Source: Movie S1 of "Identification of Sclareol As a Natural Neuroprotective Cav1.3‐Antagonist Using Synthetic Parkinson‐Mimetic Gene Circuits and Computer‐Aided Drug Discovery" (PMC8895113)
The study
The authors screen plant compounds for blockers of the calcium channel Cav1.3, then test one, sclareol, in a mouse model of Parkinson's disease. The neurotoxin 6-OHDA is infused once, on one side only, through a cannula above the substantia nigra (SNc). Mice get daily injections of sclareol or vehicle from two days before the infusion until 30 days after it.

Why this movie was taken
It shows one example vehicle-treated wild-type (C57BL/6JRj) mouse, the negative drug control. Left: baseline session, before 6-OHDA. Right: day 30. Top: the mouse exploring an open arena. Bottom: calcium activity of neurons in the dorsal striatum, on the same side as the cannula, recorded at the same time with a head-mounted miniature microscope through a GRIN lens. The neurons express the calcium sensor GCaMP6m (AAV, CaMKII promoter), brighter when calcium rises. Playback is sped up 4 times; no clock or scale bar is given.

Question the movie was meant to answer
How do the mouse's movement and its striatal calcium activity compare between baseline and day 30 with vehicle only?

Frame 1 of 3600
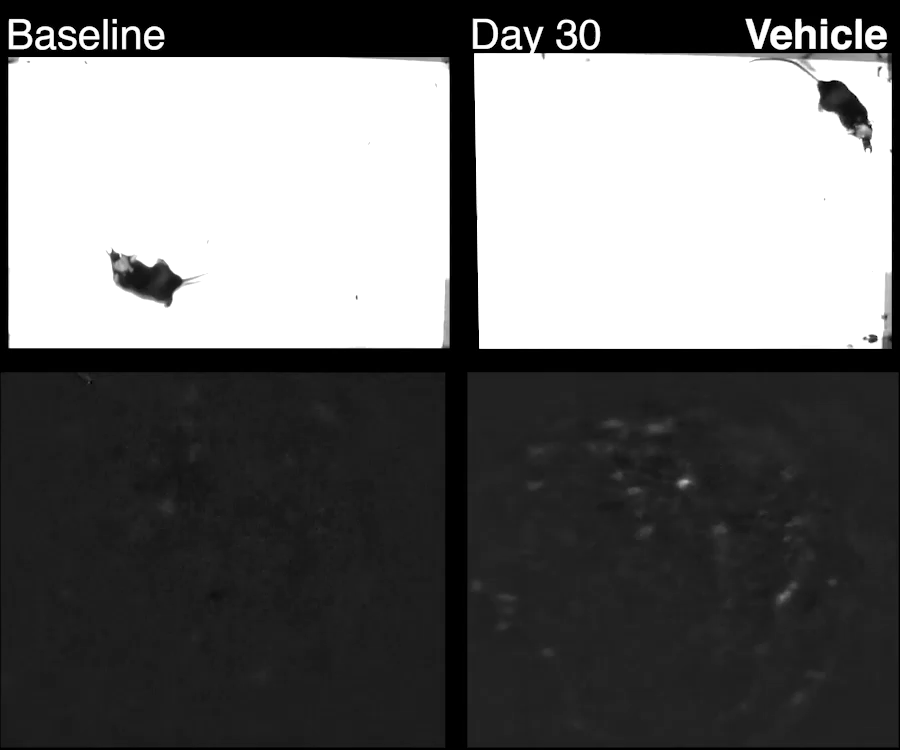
The circuit here is the nigrostriatal pathway in a freely moving mouse. Dopamine neurons of the SNc project to the dorsal striatum, where spiny projection neurons, probably most of the GCaMP6m-expressing cells given the CaMKII promoter, combine cortical and thalamic input with dopamine. From other work, dopamine excites D1 direct-pathway neurons and restrains D2 indirect-pathway neurons, and sparse groups of both fire around movement. GCaMP6m reports their spike-linked calcium rises but cannot tell the two types apart. 6-OHDA enters dopamine neurons through their transporter and kills them by oxidative damage, so a one-sided lesion should unbalance the striatum and bias the mouse to turn toward the lesioned side. With vehicle only, nothing is given to slow that loss.

At baseline the mouse is out on the open floor, its body gently bent, and its striatum is nearly silent, with only faint, diffuse GCaMP6m signal. At day 30 the mouse is in a corner, stretched out with its tail extended, while a couple of dozen scattered neurons carry raised calcium, one strongly. That could reflect disinhibited D2 neurons after dopamine loss, but one instant could equally catch different moments of movement, or differences in sensor expression or focus between sessions. Neither turning bias nor speed can be judged yet.

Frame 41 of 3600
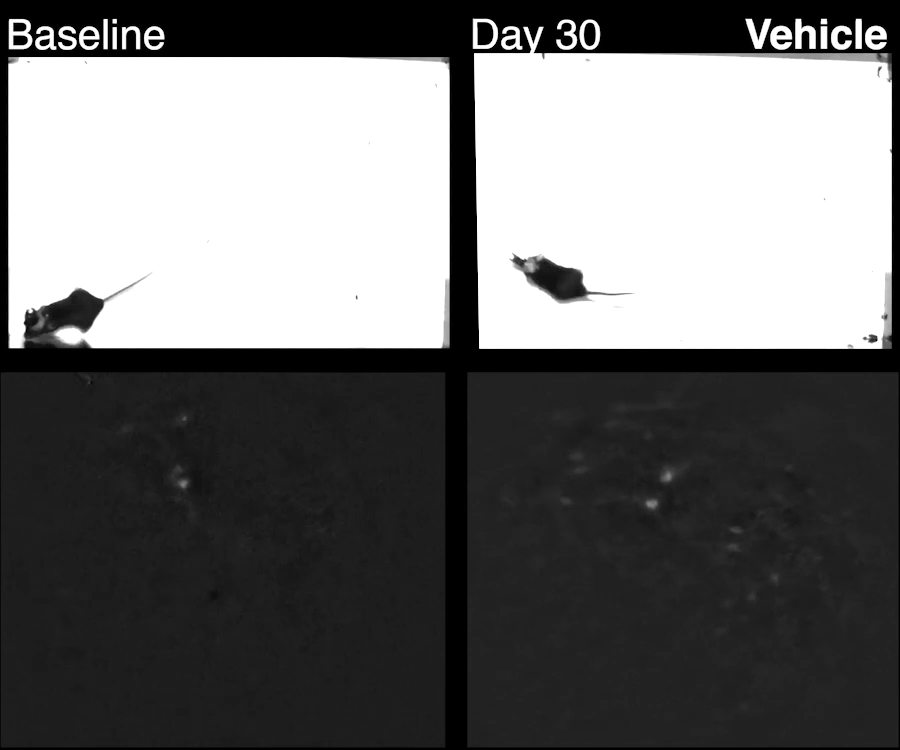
In both sessions, the striatum runs through changing sets of active neurons while the mouse patrols the arena edge. The baseline mouse completes about one clockwise circuit and ends in a corner. At day 30 it makes about one and a half, also clockwise, then moves off the wall. Vehicle treatment has therefore not left it obviously immobile, and because walls dictate turns and the direction matches baseline, this is not evidence of lesion-induced turning.

The baseline striatum was only briefly quiet at the start: a clustered group of neurons then raises calcium, peaks along the first wall, and subsides until one or two cells dominate. At day 30 activity stays more widely scattered, with different cells brightest in turn, and thins by the end. Baseline calcium falls while the mouse is still travelling, so locomotion alone does not set it; shifting cortical drive onto spiny neurons probably contributes. Disinhibited D2 neurons could explain the broader day-30 activity, but so could sensor expression or focus.

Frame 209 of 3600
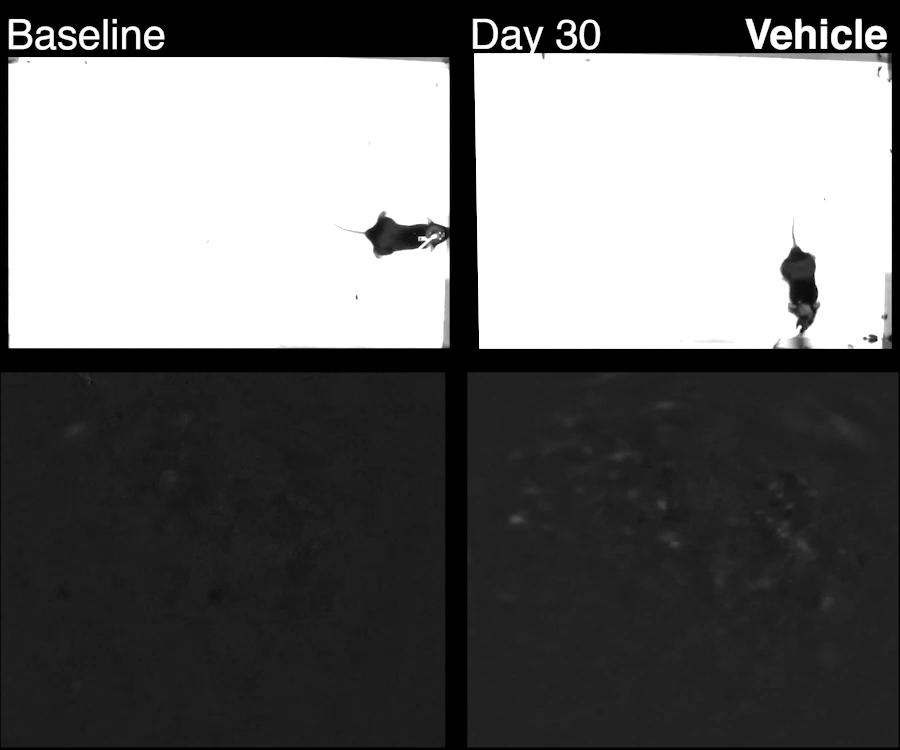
The vehicle-treated mouse now circles persistently. It completes between seven and eight clockwise laps without a reversed one and covers more than three times the ground of the baseline mouse, which runs clockwise to a corner, lingers there, doubles back along the same wall and finally crosses the interior to the opposite wall. Such circling fits one-sided dopamine loss, because lesioned mice turn spontaneously toward the lesion (PMC6767564), and clockwise would then mean a right-sided lesion. The side is not given, though, and walls still guide the path.

Baseline striatal calcium comes in bursts: nearly silent while the mouse lingers in the corner, it rises widely during the return run, flares more diffusely as the mouse turns into the interior, then collapses to a few faint cells at the wall. At day 30 many scattered neurons stay active without comparable silence, and late in the interval they surge together, nearly doubling in number. In dopamine-depleted slices both D1 and D2 neurons become more active (PMC6767564), so D2 disinhibition alone may be too narrow a reading. Cell type is unresolved here, and expression or focus may contribute.

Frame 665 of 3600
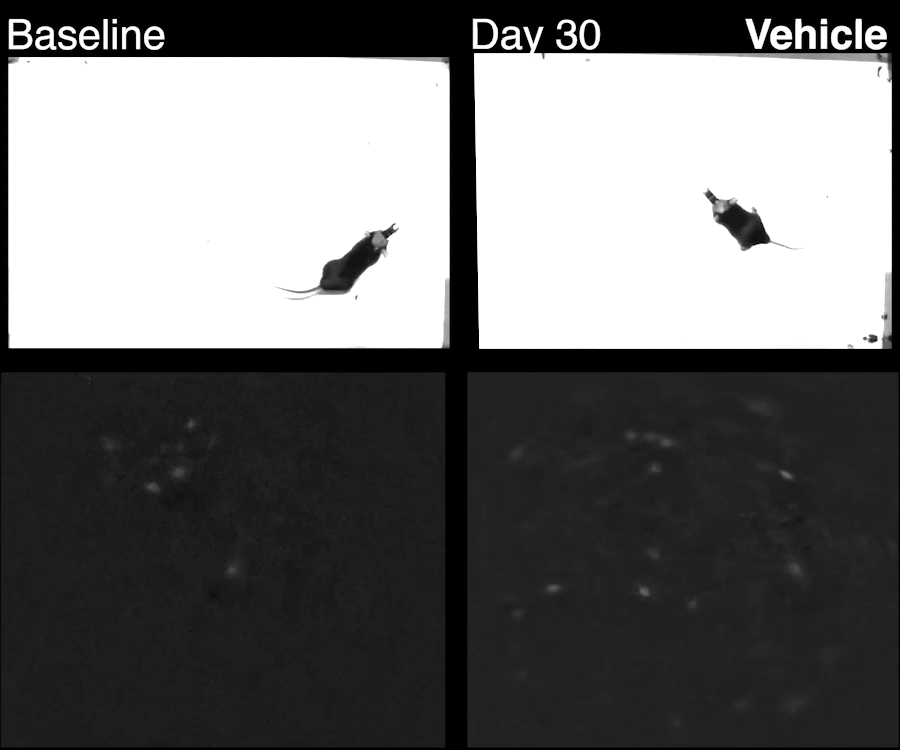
The vehicle-treated mouse goes on circling: about sixteen clockwise laps against roughly one the other way, over almost twice the distance the baseline mouse covers. The baseline mouse has the same preference at a slower pace, about seven clockwise laps against one. Since that preference precedes 6-OHDA, direction alone cannot be read as a lesion sign. What differs at day 30 is how much the mouse runs, which is not what dopamine loss usually does in mice: 6-OHDA lesions tend to shorten the distance travelled (PMC10866897).

The day-30 striatum keeps scattered neurons active at nearly every moment, with different cells dominating and one broad surge on the way. It falls to a handful of cells when the mouse stops briefly beside a wall, so movement-linked input probably feeds part of this activity. The baseline striatum is quiet for about a quarter of the interval, between repeated bursts, some broad and diffuse, others clustered. It ends with a compact group of about five neurons plus one outlier, which probably share converging cortical input. Wider day-30 recruitment fits spiny neurons released from dopamine's control, although four weeks more of sensor expression or a shifted focal plane could also reveal more cells.

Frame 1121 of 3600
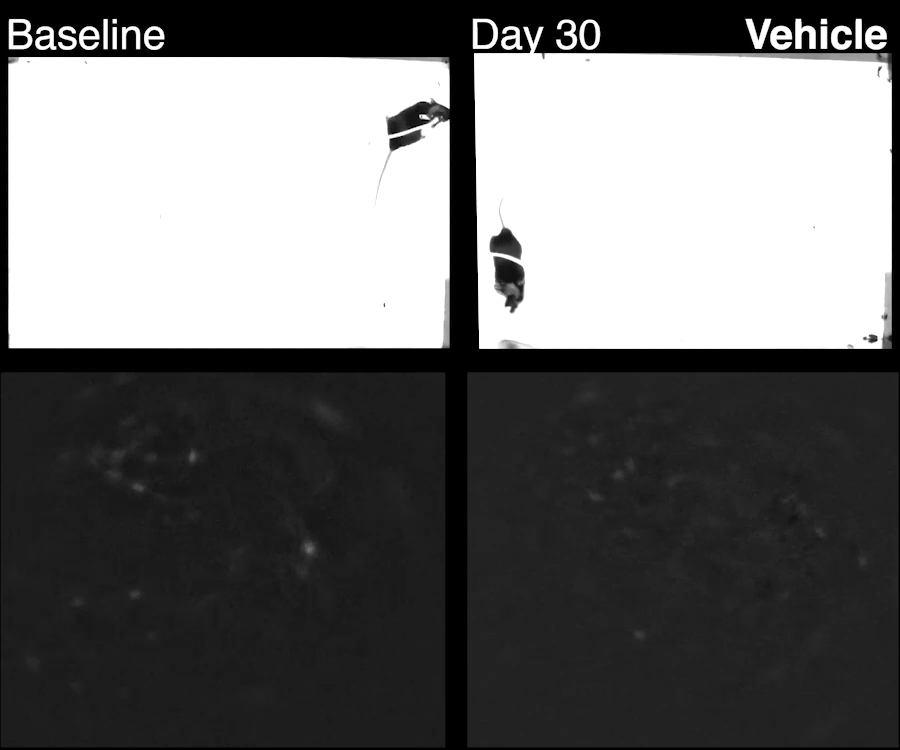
The day-30 striatum proves strongly episodic too. In the strongest surge so far, most of the field lights up as the vehicle-treated mouse breaks off a clockwise run in the open floor near a corner, and the same bright cells then fade over the next lap. That fading of fixed cells is what calcium clearance looks like, so tissue motion is unlikely to explain the whole surge. Later the activity twice thins to a few faint neurons while the mouse is still running. Spiny neurons at day 30 therefore probably still follow phasic cortical and thalamic drive, and dopamine loss might enlarge such bursts rather than hold cells on. Fixed differences in expression or focus could scale them but not cause their rise and fall.

The baseline striatum is silent in two long spells while the mouse works along the same wall, then a cluster and one brighter distant neuron rise after it relocates, so that baseline activity briefly matches day 30.

The day-30 mouse hardly ever stops. It now runs both ways, about eleven laps clockwise and six counterclockwise, including an unbroken counterclockwise spell and a counterclockwise finish. Its clockwise circling is thus a preference, not a fixed motor asymmetry.

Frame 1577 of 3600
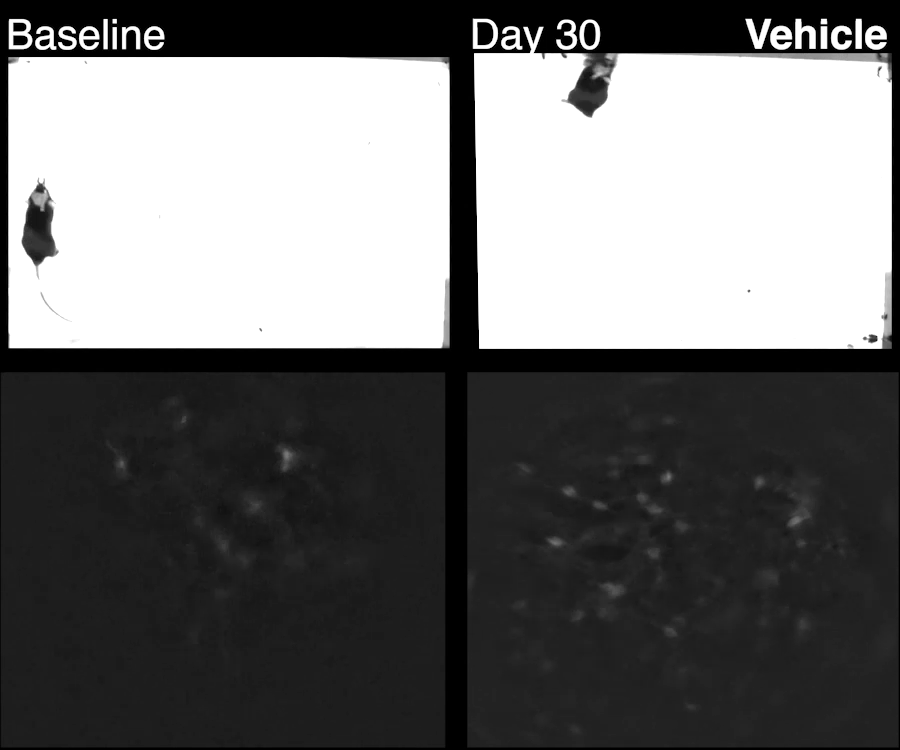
Day-30 striatal activity swings between a few cells and near field-wide surges, yet rarely reaches the silence seen at baseline. Two surges stand out, and both come with a change of direction: one as the vehicle-treated mouse turns about beside a wall, and the largest so far as it swings round on the spot near a corner and sets off the other way. Between them the mouse pauses near a corner and only a few faint neurons remain. The two surges light largely different parts of the field, so shifting input, perhaps linked to the action switch, probably selects the ensemble, while dopamine loss may let more cells join. Rapid head turns could add some motion signal, but individual cells stay bright and fade gradually afterwards.

The baseline striatum bursts when the mouse runs along the walls and falls nearly silent when it stops in the interior; the silence outlasts the first steps away, so locomotion alone does not switch it on.

The day-30 mouse makes about ten laps clockwise and four counterclockwise, and the baseline mouse about five and three. Both favour clockwise, so the direction is not specific to the lesion. Differences in sensor expression or focus remain possible.

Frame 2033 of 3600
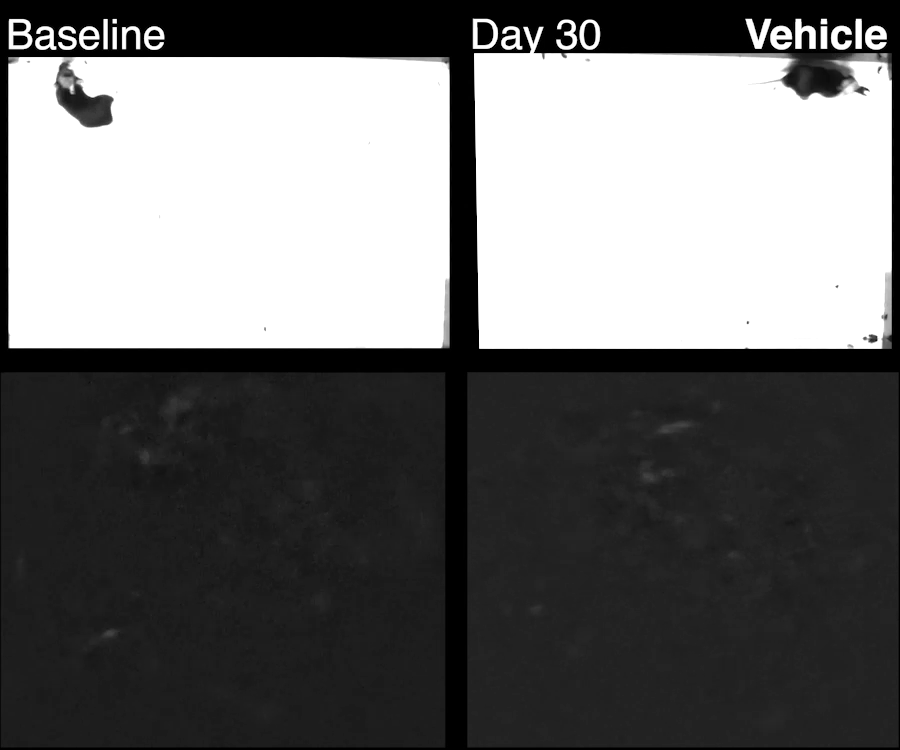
The day-30 striatum surges, then thins, while the vehicle-treated mouse keeps reversing. A broad surge spreads over many neurons as the mouse slows beside the end wall. A second one contracts into a tight, bright column of neighbouring cells as the mouse reaches the opposite end of the arena, and by the end only about a dozen faint cells remain. Neighbouring spiny neurons can thus still be recruited together at day 30, probably by shared cortical input; whether D2 disinhibition widens the surges remains unproven.

Baseline calcium tracks the mouse's pauses more plainly. It is nearly silent through two long stops, then erupts in one of the broadest, most diffuse bursts of the session just as the mouse stirs at the wall before running off. That diffuse glow is partly neuropil or out-of-focus cells. Small, changing groups follow and fade. Movement onset or the decision to move could drive the burst, since it precedes most of the travel.

The day-30 mouse makes about ten clockwise and eight counterclockwise laps, so it shows almost no net bias here although it travels three times as far as the baseline mouse, which stops for about a quarter of the interval and otherwise prefers clockwise.

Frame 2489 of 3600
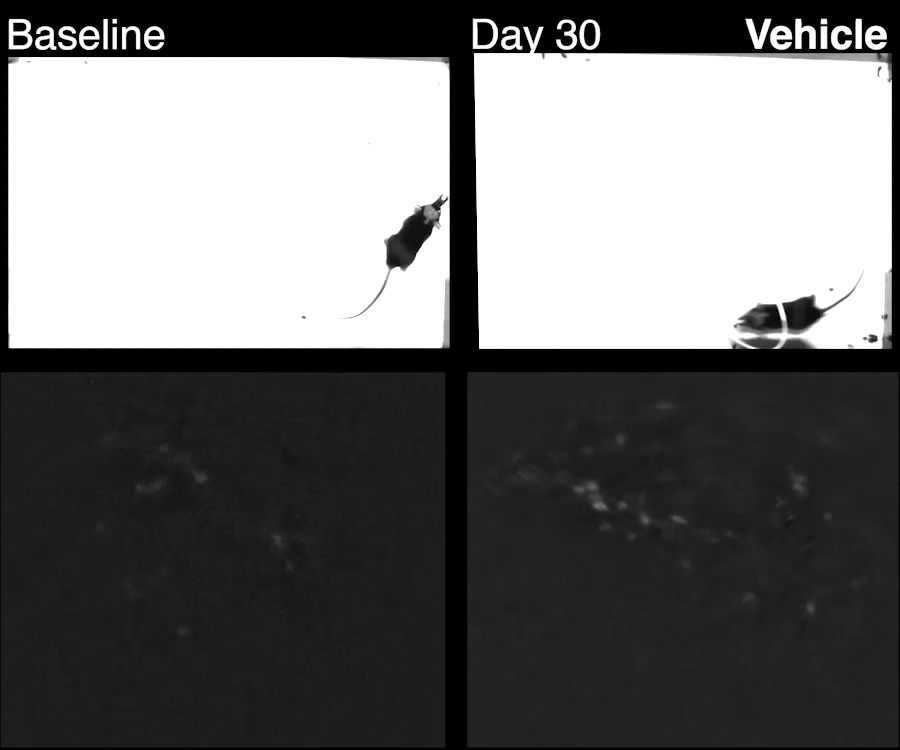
The vehicle-treated mouse returns to sustained circling: about seventeen clockwise laps against one, using both ends of the arena, some of them well off the wall. The baseline mouse also circles clockwise almost exclusively here, about ten laps against one or two, over roughly half the distance. One-sided dopamine loss would bias turning this way if the lesion is on the right, but a mouse that already circles clockwise before 6-OHDA needs no lesion to do so. The clearer change is the extra running.

The day-30 striatum recruits neurons broadly in repeated surges and falls in between, once to essentially one bright cell although the mouse is still running. Near the end the mouse stops in a corner and its striatum dims; then many neurons light up while it is still there, just before it sets off again, and a dense band of active cells persists as it runs. That timing suggests that drive for the coming movement, rather than movement itself, recruits them. Baseline alternates silence with several separate bursts of its own, in different groups of cells. Shifting cortical input probably selects the ensembles in both sessions; dopamine loss could enlarge them at day 30, but expression or focus still could too.

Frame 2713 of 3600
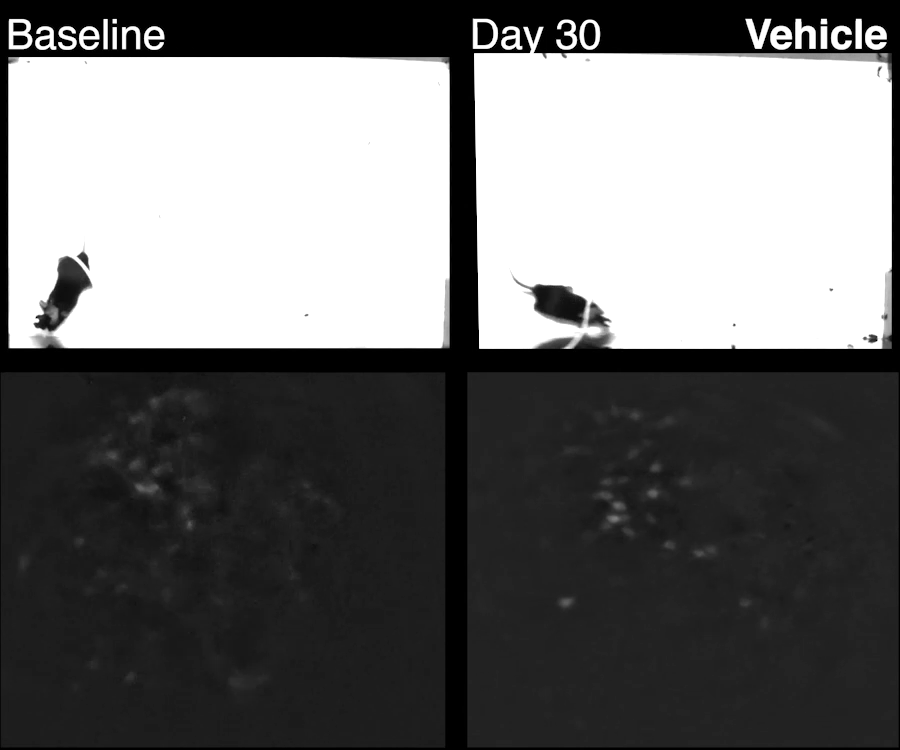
The vehicle-treated mouse mixes directions again, about six laps clockwise and two or three counterclockwise, while the baseline mouse for once goes mostly counterclockwise. Neither session shows a fixed turning direction, although one-sided dopamine loss could still add a mild bias.

The day-30 striatum recruits neurons widely, thins to about ten cells during a counterclockwise spell, then surges into a dense cluster with many outliers as the mouse slows near a corner. The same clump stays bright over most of the following lap and finally contracts to a compact group. Because it outlasts several places and headings, position does not fix this ensemble. Changing cortical or thalamic input is the likely selector, with lingering sensor signal adding to its persistence.

The baseline striatum goes silent twice while the mouse roams the interior, then shows a diffuse rise, partly neuropil or out-of-focus cells. It ends with a broad, clustered burst as the mouse noses a corner, larger than the compact day-30 group at that moment. Intact striatum can thus recruit widely; day 30 differs mainly in how often it does so.

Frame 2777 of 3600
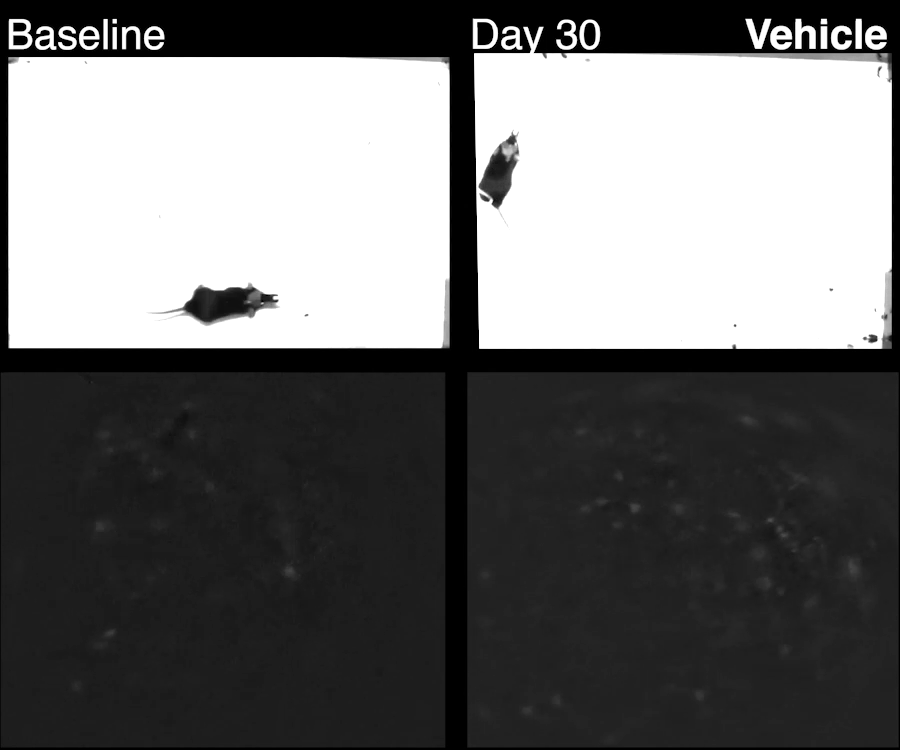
The day-30 striatum keeps a floor of active neurons through a lull in movement, whereas the baseline striatum goes nearly silent. At day 30 the cluster gives way to a scattered set with a few bright cells, thins and dims while the mouse lingers beside the end wall, then expands broadly once it is travelling again. It ends dimmer but still scattered; the fine speckle on one side may be partly tissue motion. At baseline the corner burst collapses and stays off while the mouse holds still in the interior and turns to the wall. Only a faint cluster, then a few separate cells, return during wall-following. Movement-linked cortical drive probably contributes in both sessions, and D2 disinhibition could raise the day-30 floor, though expression or focus could too.

The vehicle-treated mouse makes roughly one counterclockwise circuit, then, after the wall pause, a clockwise one. It can clearly travel both ways, so its usual clockwise preference is not a fixed asymmetry.

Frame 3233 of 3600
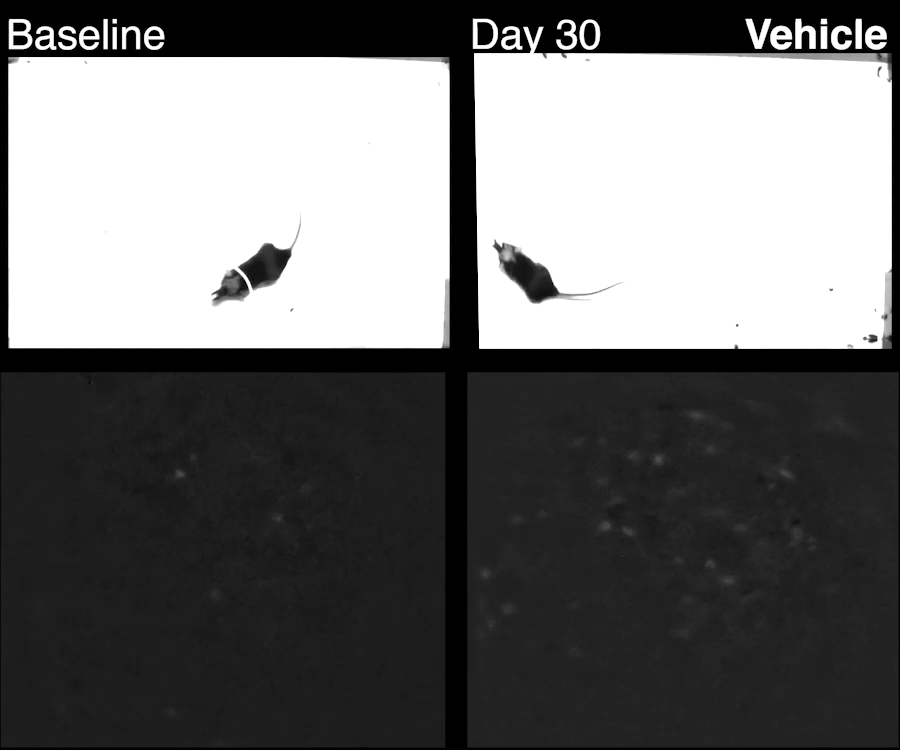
The day-30 striatum loses its active floor when the vehicle-treated mouse stops. It had just surged across about fifty neurons on a run; as the mouse holds one spot at the wall the active set drains to two or three faint cells, and about thirty light up again in the first moments of the next run. Another surge follows soon after. So the floor that survived a brief lull does not survive a longer pause, and drive tied to movement, probably cortical and thalamic, gates much of the day-30 activity. Dopamine loss could make the recovery wider, though expression or focus could too.

The baseline striatum shows the same rule more starkly. After a run of broad bursts, the mouse settles in a corner for a long stop and its striatum stays almost silent until it moves off, when a bright cluster rises. A later stop in the interior is silent as well. Neighbours that rise together probably share input.

The day-30 mouse makes about fourteen clockwise laps and one or two the other way. The baseline mouse covers less than half that distance with a weaker clockwise preference. Day-30 circling is thus strong again, but its cause remains unproven.

